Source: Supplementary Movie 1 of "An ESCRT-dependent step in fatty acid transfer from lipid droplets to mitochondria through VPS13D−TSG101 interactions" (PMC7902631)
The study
The authors use cultured mammalian cells to ask how fatty acids stored in lipid droplets (LDs) reach mitochondria during starvation, and what the large protein VPS13D and the ESCRT protein TSG101 have to do with it.

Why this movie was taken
Mitochondria and LDs both move, so the authors followed them live. It is a close-up in a HEK293 cell expressing VAB-GFP (the VAB domain of VPS13D, shown red), Halo-TSG101 (green) and mitoBFP (mitochondria, blue); LDs are labelled with BODIPY-C12, a fluorescent fatty acid (gray). The matching figure says the cell was treated with oleic acid and starved in EBSS; the movie caption does not repeat this. Three panels show the same field: left, LD and mitochondria; middle, LD, TSG101 and VAB; right, all four merged. Live confocal imaging, one frame every 18 s; printed clock (min:s) from 00:00 to 05:06. Scale bar 2 µm.

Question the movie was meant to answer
Where are VAB-GFP and Halo-TSG101 relative to LDs and mitochondria over time, and how do the LDs behave meanwhile?

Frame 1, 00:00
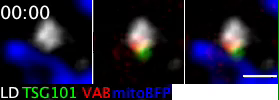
A starved HEK293 cell must burn stored fat. Its lipid droplets (LDs) hold triglyceride under a phospholipid monolayer, and fatty acids released from them are oxidised in mitochondria, so close apposition shortens the transfer route. VPS13 proteins are known as bridge-like lipid carriers at organelle contacts, and their VAB domain binds adaptors. TSG101 belongs to ESCRT-I, best known for helping remodel membranes. Here VAB-GFP is only a fragment of VPS13D: it reports where that domain is recruited, and should lack the lipid-transfer channel. The movie asks whether VAB and TSG101 stay together at the LD–mitochondrion interface, and whether the droplet changes there.

At the start, one large LD, nearly 2 µm long and rich in BODIPY-C12, already lies against an elongated mitochondrion. VAB and TSG101 are concentrated on the droplet's mitochondrion-facing side rather than around its whole surface. They overlap partly, with VAB reaching further onto the LD and TSG101 extending toward the mitochondrion. That polarity suggests a specialised surface domain, probably at a contact site, though light microscopy cannot resolve the tens-of-nanometres gap of a true contact. The droplet narrows slightly toward this patch; one frame cannot say whether the proteins are deforming it. A much fainter LD sits near the mitochondrion further along.

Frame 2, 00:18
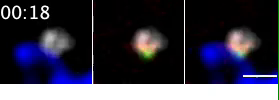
The LD and its mitochondrion stay paired while both slide about 0.4 µm the same way in 18 s. This fits physical tethering, but the neighbouring mitochondrion and the faint LD also leave the field, so bulk movement of cytoplasm or drift could carry everything together. More telling is the relative change: the droplet also moves about 0.4 µm toward the mitochondrion, and their signals now overlap at its lower edge.

TSG101 stays at that mitochondrion-facing edge, now drawn in against the droplet, and almost all of VAB lies over the adjoining LD. The polarity therefore survives the movement, as expected if the proteins are held at a surface domain rather than passing by chance. The droplet has become rounder, with a dimmer lobe away from the brightest C12 signal, so its earlier taper was not a fixed shape. Its C12 signal drops by about a quarter, but VAB and TSG101 weaken too, TSG101 most. Rotation, a focus change or a second LD behind could explain the shape and the shared dimming; neither remodelling nor fatty acid transfer is shown.

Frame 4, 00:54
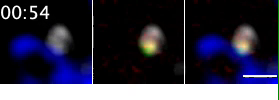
VAB and TSG101 gather into one compact patch on the LD's mitochondrion-facing side. By 00:36 VAB overlaps TSG101 much more closely than at 00:18, and their centres lie only about 0.2 µm apart, against nearly 0.5 µm at the start. The patch persists at 00:54 with both proteins about as bright, and TSG101 still reaches slightly further toward the mitochondrion. This fits the two proteins sharing a surface domain, perhaps by binding each other; a review lists TSG101 as a partner of the VPS13D VAB domain [PMC12066543]. Rotation of the patch in the focal plane could also tighten the overlap, and VAB does not increase, so recruitment of more VAB is not shown.

The LD keeps its lower end over the mitochondrion while its body reorients: the dim lobe disappears and the droplet becomes an oval whose patch-bearing end points at the mitochondrion. Such pivoting around an attached end favours a local tether over simple shared drift. The C12 signal also falls further, to about half its starting level, and the visible droplet narrows slightly. That is rapid for fat consumption, and losing the lobe within 36 s is abrupt; rotation, a second LD leaving focus, or bleaching is likelier. The faint LD that reappears nearby carries no detectable VAB or TSG101.

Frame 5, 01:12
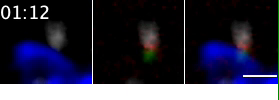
The droplet and mitochondrion are pulling slightly apart, and the patch between them resolves into an ordered series: LD, VAB, TSG101, mitochondrion. The LD's lower end withdraws by about a quarter of a micrometre and now only touches the mitochondrial edge. TSG101 moves the opposite way with the mitochondrion, so most of it lies beyond the C12 signal and over mitoBFP, while VAB caps the droplet's tip. The near-complete overlap at 00:54 was therefore not a fixed arrangement. VAB probably holds to the LD end while TSG101 sits in a flexible or extended zone reaching toward the mitochondrion, although movement between sequentially captured channels could exaggerate their separation.

The LD also narrows and tapers toward VAB, as a droplet pulled at an anchored end might. It continues a gradual decline: C12 is now about a quarter of its starting level, and the droplet's visible diameter has fallen from about 1.6 to 1.2 µm over 72 s. Shrinkage by fat export would look like this. However, VAB and TSG101 have fallen in nearly the same proportion, and both halve in this step, so a shared focus shift is the stronger reading; the mitochondrial signal, from a thicker structure, need not follow.

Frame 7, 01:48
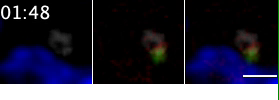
VAB and TSG101 stay with the droplet as its contact with the mitochondrion changes. At 01:30 the LD rounds up and its lower edge overlaps the mitochondrion again, while the patch swings to its flank. The two proteins still adjoin rather than merge, VAB lying on the LD and TSG101 about 0.4 µm further out. By 01:48 most of the LD has lifted away, and the patch lies between it and the mitochondrial edge in the same order. My suggestion that TSG101 moves with the mitochondrion now looks weak: it is probably held mainly at the LD, through VAB or another partner.

The LD's C12 signal becomes uneven, with a dark centre and a small lobe inside the VAB–TSG101 patch. This could be local remodelling, with the surface drawn out where ESCRT proteins gather. However, large droplets in a VPS13D-depleted cell also change between filled discs and rings from frame to frame, so a ring alone does not report VPS13D activity; a second droplet or a section grazing a tilted LD would look similar. C12 halves again from 01:12 to 01:48, to about an eighth of its first level, and this time VAB is steady and TSG101 brighter. Focus on the patch therefore no longer explains the loss. Tilting of the LD, C12 bleaching or real fat loss could, and no C12 is detectable in the mitochondrion, so fatty acid transfer is not shown.

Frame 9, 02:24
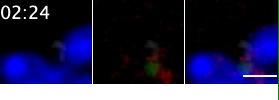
The droplet now appears drawn out between two mitochondria, with its narrow end pointing at TSG101. At 02:06 the LD shows as a C12 ring with a side lobe, its lower rim over the first mitochondrion. By 02:24 a second mitochondrion has moved against it, and only a faint hook remains, whose tail, roughly 1 µm long, runs down to the TSG101 patch, with weak VAB at the junction. A tail aimed at TSG101 fits ESCRT-linked remodelling of the LD surface. However, losing about three quarters of the remaining C12 in 18 s is far too fast for lipolysis; the droplet has probably tilted or left focus, leaving a grazing section.

TSG101 stays over the first mitochondrion's edge, beyond the C12, so my view that it is held mainly at the LD now looks too firm; it may bridge both. VAB also appears away from TSG101: as a compact spot over the first mitochondrion at 02:06, and at 02:24 as a stronger patch beyond TSG101, over mitoBFP, both without C12. Miro is known to recruit VPS13D to mitochondria. Its C-terminal region, including VAB, was first implicated [PMC7999203], but a later study maps Miro binding to a motif beside VAB [PMC10897228], so whether this fragment could bind Miro is uncertain. Another adaptor or an unseen droplet is possible.

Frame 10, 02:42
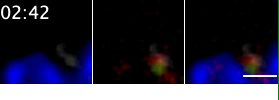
The droplet is rebuilding its VAB–TSG101 patch. VAB, weak at the junction at 02:24, now covers much of the lower LD and extends across most of TSG101, although TSG101 still reaches further from the LD, keeping the order LD, VAB, TSG101. VAB rises about twofold around TSG101 while TSG101 itself rises by less than a third. Better focus should brighten both, so VAB probably gathers here. Part of it may come from the strong VAB patch beyond TSG101, which is now joined to the rebuilt one by weaker signal.

TSG101 has moved about a third of a micrometre with the LD's lower end, into the gap between the mitochondria. It therefore follows the droplet even without clear overlap with mitoBFP, which again favours holding at the LD, probably through VAB or a shared partner, over a fixed bridge.

The LD is still elongated, about 1.7 µm long, but its broad part now lies at the patch and its narrow neck points away. The fine tail aimed at TSG101 was therefore not a stable extension. Fat could have flowed toward the patch, but a tilting droplet or two touching droplets explain this more simply. C12 has partly recovered, to roughly half its 02:06 level. The broad end now nears the second mitochondrion's edge, and a weak VAB patch persists over the first.

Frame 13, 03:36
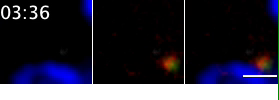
VAB and TSG101 now persist as a shared patch even as the droplet almost vanishes from view. At 03:00 the LD is again a C12 ring with its thick end inside the patch, against the first mitochondrion, and the two proteins overlap strongly. VAB reaches its brightest here, more than three times its 02:06 level around TSG101, whereas TSG101 gains less than half. By 03:18 only C12 specks remain, lying in the patch at the mitochondrial edge. By 03:36 one faint speck sits about 1 µm away, while the patch stays compact beside that mitochondrion, VAB nearer the speck and TSG101 further out. The second mitochondrion has moved off.

The proteins are probably held together by direct binding or a shared partner. VAB gathers without a matching gain in TSG101, so simple one-to-one recruitment is not supported. My view that TSG101 is held mainly at the LD needs loosening: the patch may sit on an LD part out of focus, on a C12-poor membrane, or at the mitochondrion. C12 at 03:00 regains about 60% of its 02:06 level, so much of the 02:24 loss was not consumption, but it never nears its original level. The new loss comes while VAB and TSG101 stay bright; the LD body has probably left focus or moved away, and fat loss cannot be excluded.

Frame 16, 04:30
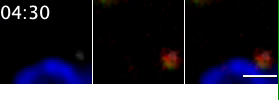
The patch regains its droplet, and with it the original polarity: LD, VAB, TSG101, mitochondrion. C12 reappears next to VAB at 03:54, where the patch is cut off by the field edge and TSG101 cannot be followed. C12 is undetectable at 04:12, when VAB and TSG101 are back together, then returns by 04:30 as a spot about half a micrometre wide inside the VAB zone. TSG101 has swung from the patch's outer side to face the mitochondrion. This reversal suggests the patch turns as a unit, with VAB consistently nearest the LD whenever C12 is visible.

The C12 coming and going within 18 s favours an LD slipping in and out of focus under a persistent patch, and weakens my suggestion of a C12-poor membrane. The spot is far smaller than the first droplet, with about 2% of its C12 signal, but could be its tip, a remnant or another LD. Gradual shrinkage by fatty acid export would end in such a remnant, yet the movie cannot tell these apart. A second VAB–TSG101 patch enters far from this one without visible C12, suggesting their pairing is not unique to this site.

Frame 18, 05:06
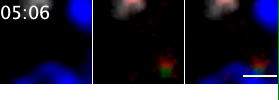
VAB and TSG101 outlast the visible droplet at the tracked site, and their order sharpens. The small C12 spot is gone by 04:48, yet TSG101 stays at the mitochondrial edge with VAB on its far side. By 05:06 their centres lie about 0.4 µm apart and they overlap little, so they probably occupy adjoining zones of one assembly rather than a fully mixed patch. Without C12, the membrane under VAB is unknown; an LD just out of focus remains likely, but a droplet too depleted to see would look the same.

A large LD, about 2 µm wide, enters at 04:48 with intense VAB reaching nearly 1 µm beyond its C12, and faint TSG101 at the rim. LD, VAB, TSG101 is therefore probably not peculiar to one droplet, and the distant patch I described as lacking C12 may belong to this LD. By 05:06 that VAB extension has gone, leaving weaker VAB over the C12, too abruptly to separate disassembly from rotation or focus. This LD's C12 peak is still about two thirds of the first droplet's, so uniform bleaching alone does not explain the tracked LD's disappearance. The tracked droplet did become smaller and dimmer in view, but because LD identity is lost between appearances, fat loss or fatty acid transfer is not established.

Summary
During starvation, fatty acids stored in LDs must reach mitochondria, and close LD–mitochondrion apposition shortens that route. Here VAB and TSG101 form a small polarised assembly on the droplet's mitochondrion-facing side, rather than coating the LD. At 00:00 a C12-rich LD nearly 2 µm long carries this patch beside a mitochondrion. The proteins overlap closely at 00:54, then separate at 01:12 into the order LD, VAB, TSG101, mitochondrion. Meanwhile the visible LD becomes gradually smaller and dimmer: its diameter falls from about 1.6 to 1.2 µm by 01:30, and C12 to about an eighth by 01:48. From 01:30 to 02:42 the LD pivots and changes outline, including a C12 tail pointing at TSG101 at 02:24. VAB then brightens more than threefold around TSG101 between 02:06 and 03:00, with little gain in TSG101. After 03:18 C12 comes and goes, but the paired proteins are found beside the mitochondrion until 05:06, except at 03:54, when the patch is cut off. A large LD with VAB enters at 04:48. Probably VAB and TSG101 are held in one flexible assembly linked to the LD. The abrupt C12 losses fit focus changes; the gradual decline could include real shrinkage.

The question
The movie answers it partly. For location the answer is fairly clear: VAB and TSG101 stay together at one side of the LD, usually near a mitochondrion, with VAB nearer the droplet and TSG101 further out (00:00, 01:12, 02:42, 04:30). Their overlap varies from nearly complete (00:54) to slight (05:06), and at 02:06 and 02:24 the strongest VAB lies apart from TSG101, over mitoBFP. For LD behaviour, the authors' reading that the LD gradually gets smaller during contact matches what is visible. Its cause is uncertain: until 01:12 VAB and TSG101 dim in parallel with C12, as focus loss would predict, but then C12 keeps falling while they hold or recover. The droplet also appears to taper or form a tail toward the patch (01:12, 02:24), compatible with remodelling. Tilt, bleaching and lost LD identity prevent proof of fat loss, and no C12 is detectable in mitochondria, although the dark display could hide a weak signal. Cause would need volumetric imaging and TSG101 depletion.

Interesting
First, VAB and TSG101 separate into layers (01:12, 05:06). They may mark different zones of one contact, with TSG101 bridging outward. I am moderately confident, because sequential capture could shift moving objects. Simultaneous two-colour super-resolution imaging with channels swapped would test it.

Second, the patch persists when C12 is undetectable (04:12, 05:06) or reduced to a speck about 1 µm away (03:36). It may sit on an out-of-focus LD, a depleted LD, or a C12-poor membrane such as ER. Persistence is clear, but the membrane's identity is not. Fast z-stacks with ER and LD-coat markers, or correlative electron microscopy, would distinguish these.

Third, VAB lies over mitoBFP away from TSG101 and visible C12 at 02:06 and 02:24, just before it builds up at the patch. This could be a separate mitochondrial pool that exchanges with the LD pool. Miro recruits VPS13D, but its binding motif was mapped beside VAB rather than within it [PMC10897228], so this fragment may use another adaptor. Confidence is low, from a brief signal. Miro depletion and photoactivation of VAB would test it; full-length VPS13D should be compared, since an expressed fragment may bind differently.

